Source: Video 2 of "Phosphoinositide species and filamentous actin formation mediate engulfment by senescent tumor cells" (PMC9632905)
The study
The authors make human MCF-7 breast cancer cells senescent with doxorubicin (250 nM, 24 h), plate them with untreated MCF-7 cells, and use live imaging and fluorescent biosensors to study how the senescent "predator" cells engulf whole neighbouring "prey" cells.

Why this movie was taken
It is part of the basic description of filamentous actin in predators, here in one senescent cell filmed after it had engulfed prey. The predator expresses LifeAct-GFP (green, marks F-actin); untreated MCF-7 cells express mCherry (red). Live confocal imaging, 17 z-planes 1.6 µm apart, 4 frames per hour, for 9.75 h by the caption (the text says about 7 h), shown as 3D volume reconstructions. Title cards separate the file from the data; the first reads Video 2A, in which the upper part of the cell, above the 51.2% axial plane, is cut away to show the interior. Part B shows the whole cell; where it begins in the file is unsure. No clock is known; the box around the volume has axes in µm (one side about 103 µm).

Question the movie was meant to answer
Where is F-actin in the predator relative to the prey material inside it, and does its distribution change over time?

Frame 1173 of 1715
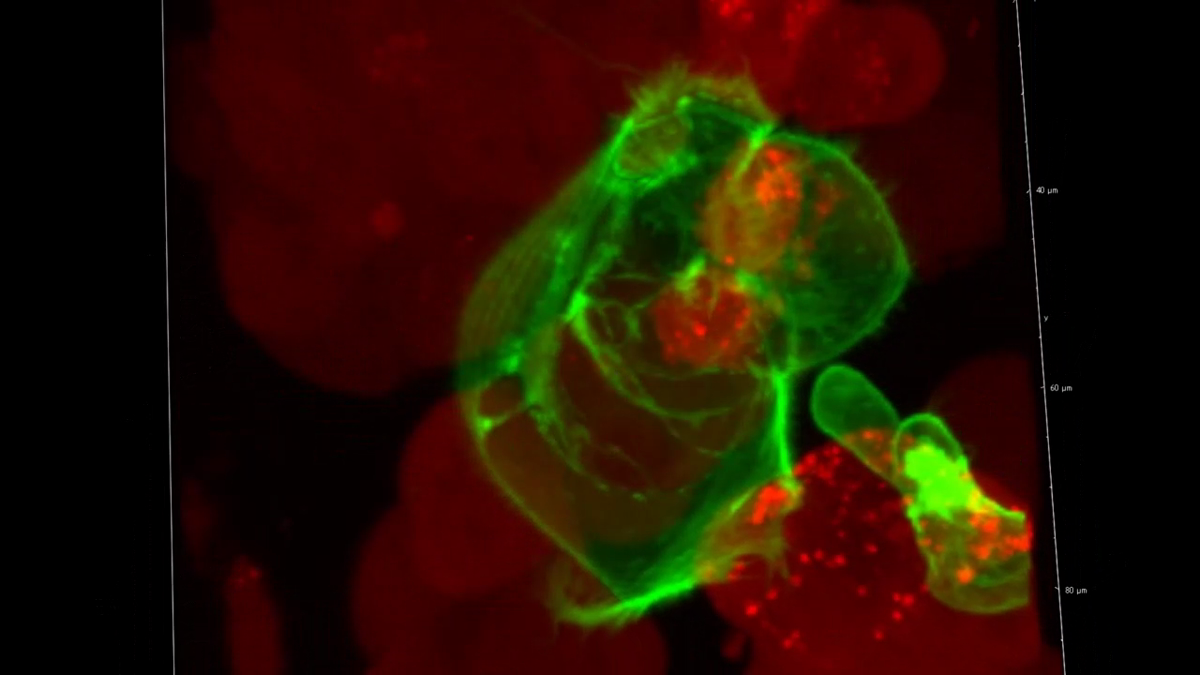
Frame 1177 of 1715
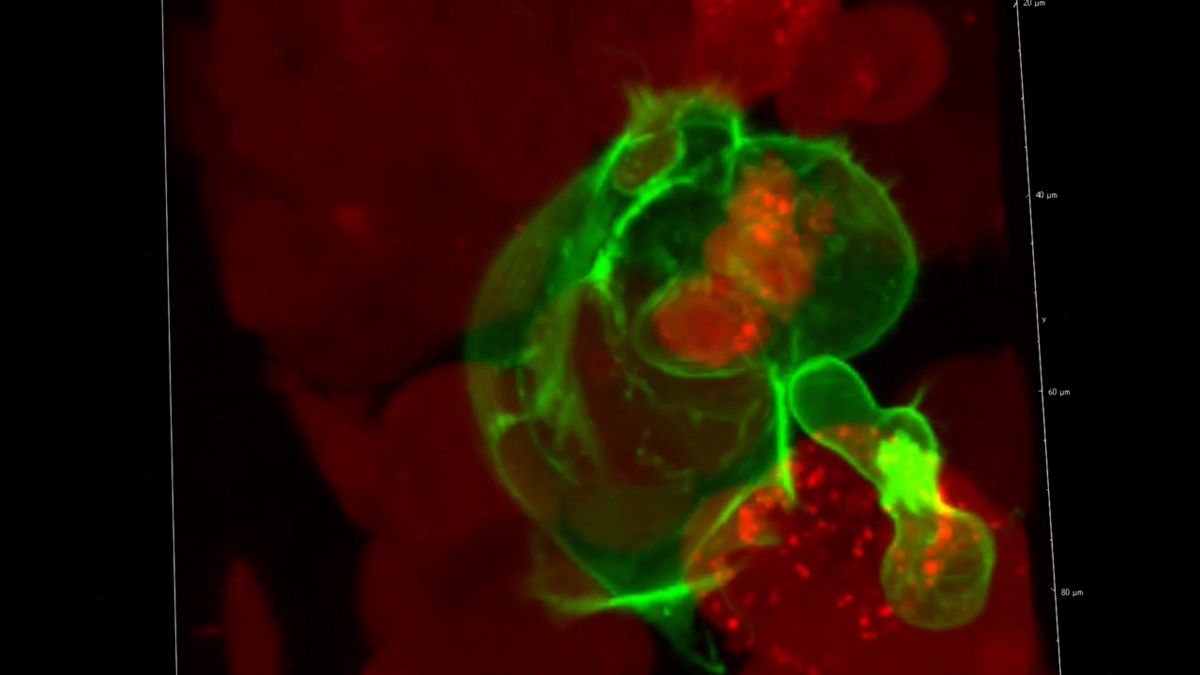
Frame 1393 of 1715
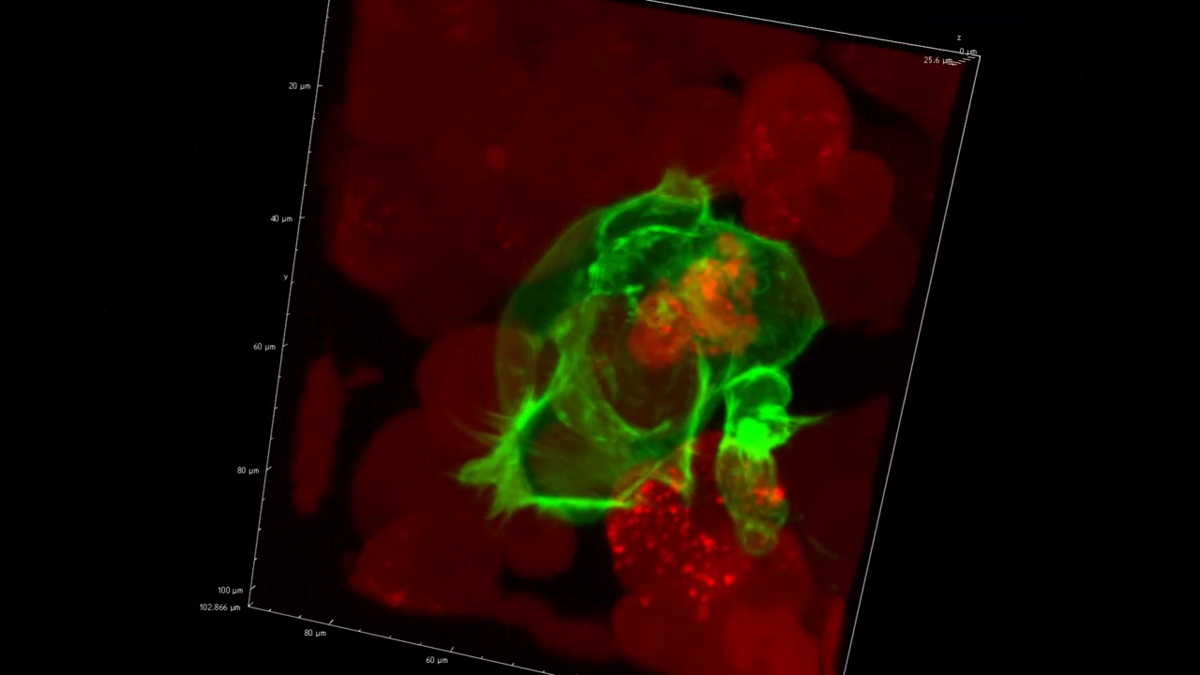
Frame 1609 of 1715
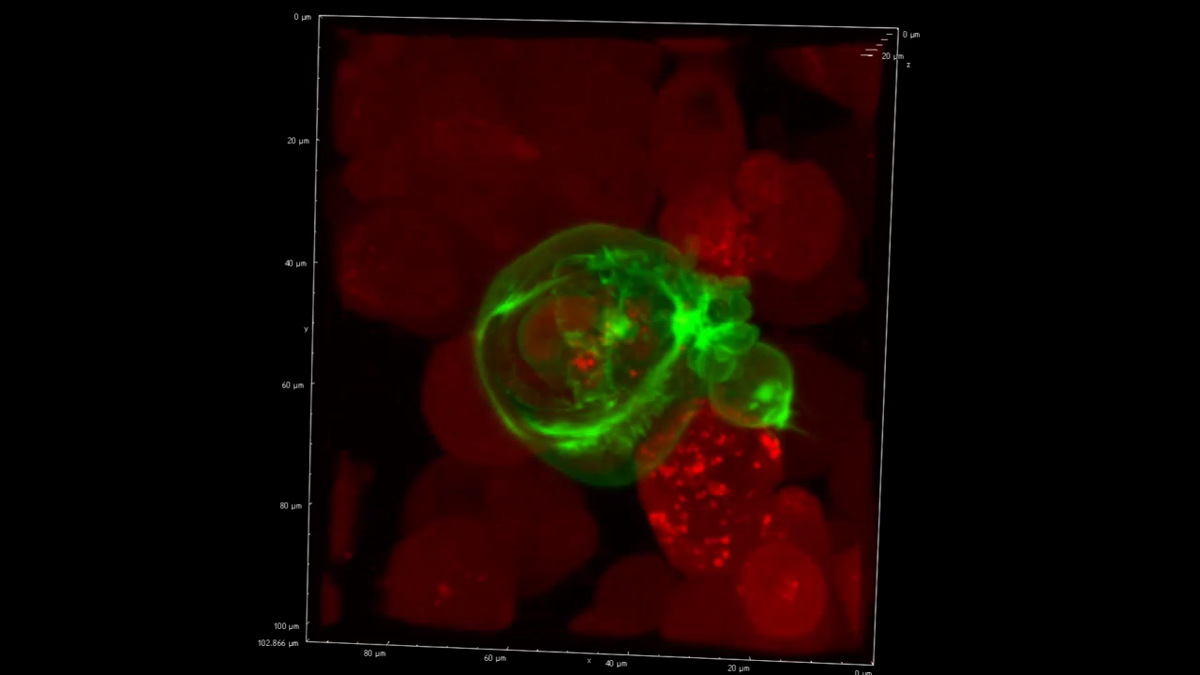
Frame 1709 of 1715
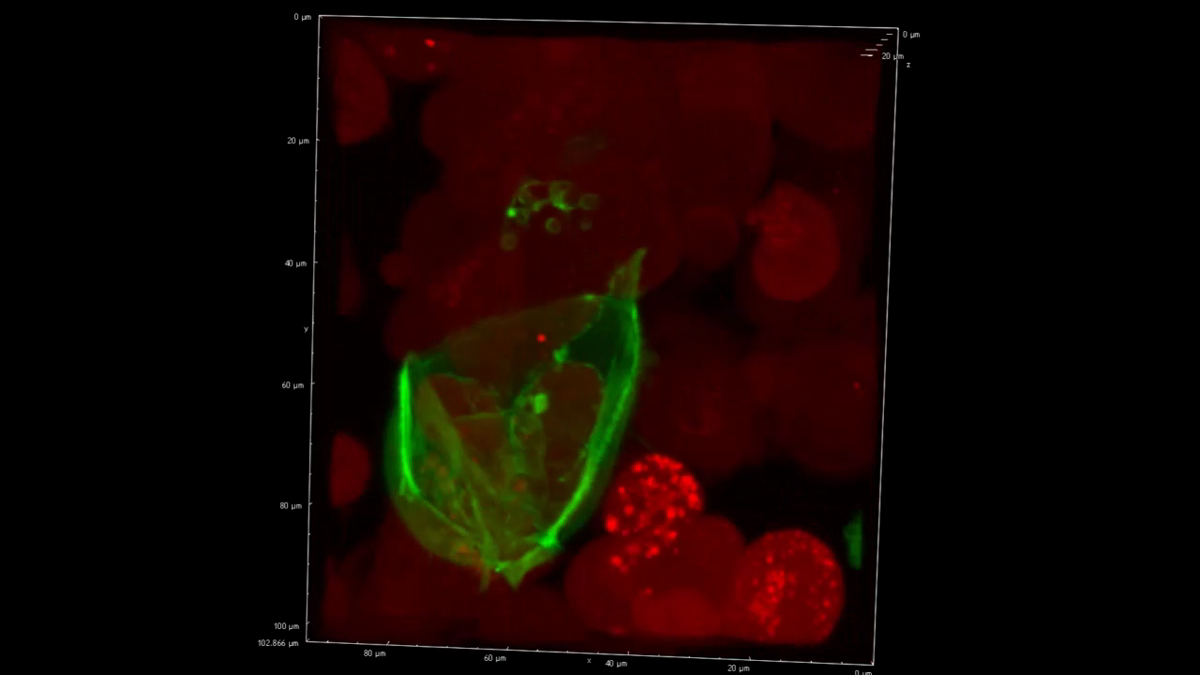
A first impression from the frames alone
Predator LifeAct signal appears within the prey outline just before and during collapse. Seen: LifeAct foci and loops overlap the prey masses at 1393-1416, a compact LifeAct spot lies centrally in the elongated prey at 1562, and bright patches sit among fragments in the cutaway at 521, where overlying cortex has been removed. Known: LifeAct binds any F-actin it can reach. Inference: the vacuole and prey membranes may be breached, so that predator LifeAct-GFP labels the prey's own actin, or predator cytoplasm may intrude between prey pieces. Either would put a membrane breach near the moment of collapse. Infoldings of the vacuole rim seen in projection are the main alternative.

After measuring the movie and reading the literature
Actin over, not inside, the swallowed cells
In this one cell, the predator's actin signal that seems to lie inside the swallowed cells mostly lies toward one face of them or between their pieces, and the movie gives no good evidence that the vacuole has broken open.

What could not be tested comes first: the 1562 spot appears while the camera is still, so its depth is unknown, and there are no single slices or damage markers. All counts below come from one predator and one prey collapse.

The question is whether the predator's actin reporter enters its prey just before collapse, which would imply a broken vacuole. The overlap is real: foci and loops on the red masses at 1393-1416, a small spot at 1562, patches among fragments at 521. But Part B is a see-through view, so overlap says little about depth.

Twice the camera turns while time is held. Foci inside the prey should move with it. In 1204-1369, 13 of 13 green peaks over the prey shift the same way (mean -8.8 px; prey features 0.0, SD 3.0), and in 1375-1423, 20 of 20 do (-6.5; SD 2.2). A control tempers this: green elsewhere has a similar mean, -6, so a partial colour offset may contribute. That green takes both signs (23 of 87 and 20 of 74 positive), which a uniform shift cannot explain. The brightest foci therefore probably lie toward one face of the prey; about 6 of 20 dimmer peaks in the second run are unresolved.

The cutaway is an independent test. Prey median green is 22-58 against cytoplasm 96-131 in all 25 measurable time points. At 526, green is 121 in red-free pixels and 21 in the reddest, so the 521 patches lie mostly between pieces. Against this, green and red mix at 511 in moderately red pixels. After 535, green rings enclose separate pieces. That these divide the vacuole is inference.

Red in the predator cytoplasm drifts from 4.3 to 5.3 across collapse, within its scatter, and mostly falls with distance from fragments. A small leak is not excluded.

The 1562 spot lasts one time point and is missing from the matching cutaway core. A wall patch or an intact finger between lobes is likelier than entry through a hole, but this is judgement.

The paper already says that actin structures form, vanish and re-form as prey breaks from one vesicle into several, citing this video. Fig 1B marks the patches; Fig 1H and S1 Fig C show rings around prey pieces. Of three other movies opened none shows collapse; S1 shows actin patches over prey before digestion.

The breach reading is not supported; the rest is published, apart from one untestable spot.

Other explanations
1. Breach, LifeAct entering and labelling prey actin: about 0.07. For: the spot appears one time point before fragmentation; cytoplasmic red drifts up slightly (4.3 to 5.3); mixing at 511. Against: prey not filled with green; the red drift is within its scatter, absent from the late median, and mostly falls with distance from fragments. A small or brief breach would be missed.
2. A finger or infolding of intact wall between prey lobes: about 0.25 for the 1562 spot alone; overlaps with the best explanation. For: green bands separate dark lobes at 496-499. Depth untested.
3. LifeAct-positive debris shed into the vacuole: about 0.06. For: clumps persist late (571, 721). Against: not followed into the lumen.
4. Axial colour offset or fit bias giving the one-sided parallax: about 0.12 as main cause. For: other green has mean -6.1 and -6.3. Against: that green has both signs (23 of 87 and 20 of 74 positive), while 0 of 14 and 0 of 20 over prey do. If true, the parallax test loses force, but the cut-surface result stands.
5. Bleed-through or display overlap: about 0.05; may explain the dim peaks.

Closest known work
PMC9632905 (source, opened): nearest; same cell, same actin structures. Left as new: only the depth check, which is a negative, and one transient spot. PMC5624876 (opened, passages): stages of entosis in A431 and MCF-7; actin disruption impeded invasion but not degradation, which speaks against actin being needed for break-up there. PMC12273632 (opened, passages): review; resolving phagosomes fragment by fission; macrophages. PMC7822940 (opened, passages): vacuole pH in cell-in-cell death; nothing found on actin foci or rupture. PMC10581180 (abstract only): actin around hypha-containing phagosomes, phagosome integrity; fungal cargo. PMC10669708 (abstract only): persistent vacuoles in senescent engulfing cells.

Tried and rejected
Depth of the 1562 spot by parallax: impossible, camera still. Red leak: first mask gave 3 to 13 at 541-571; excluding pixels near fragments left a small drift (4.3 to 5.3). My first report called this 'no step'; that was too strong. Colour-offset control: partly adverse, so the probability was lowered from 0.85 to 0.75. Metric depth: approximate only. The literature searches returned no report of LifeAct entering prey; ten searches of titles and abstracts cannot exclude one.

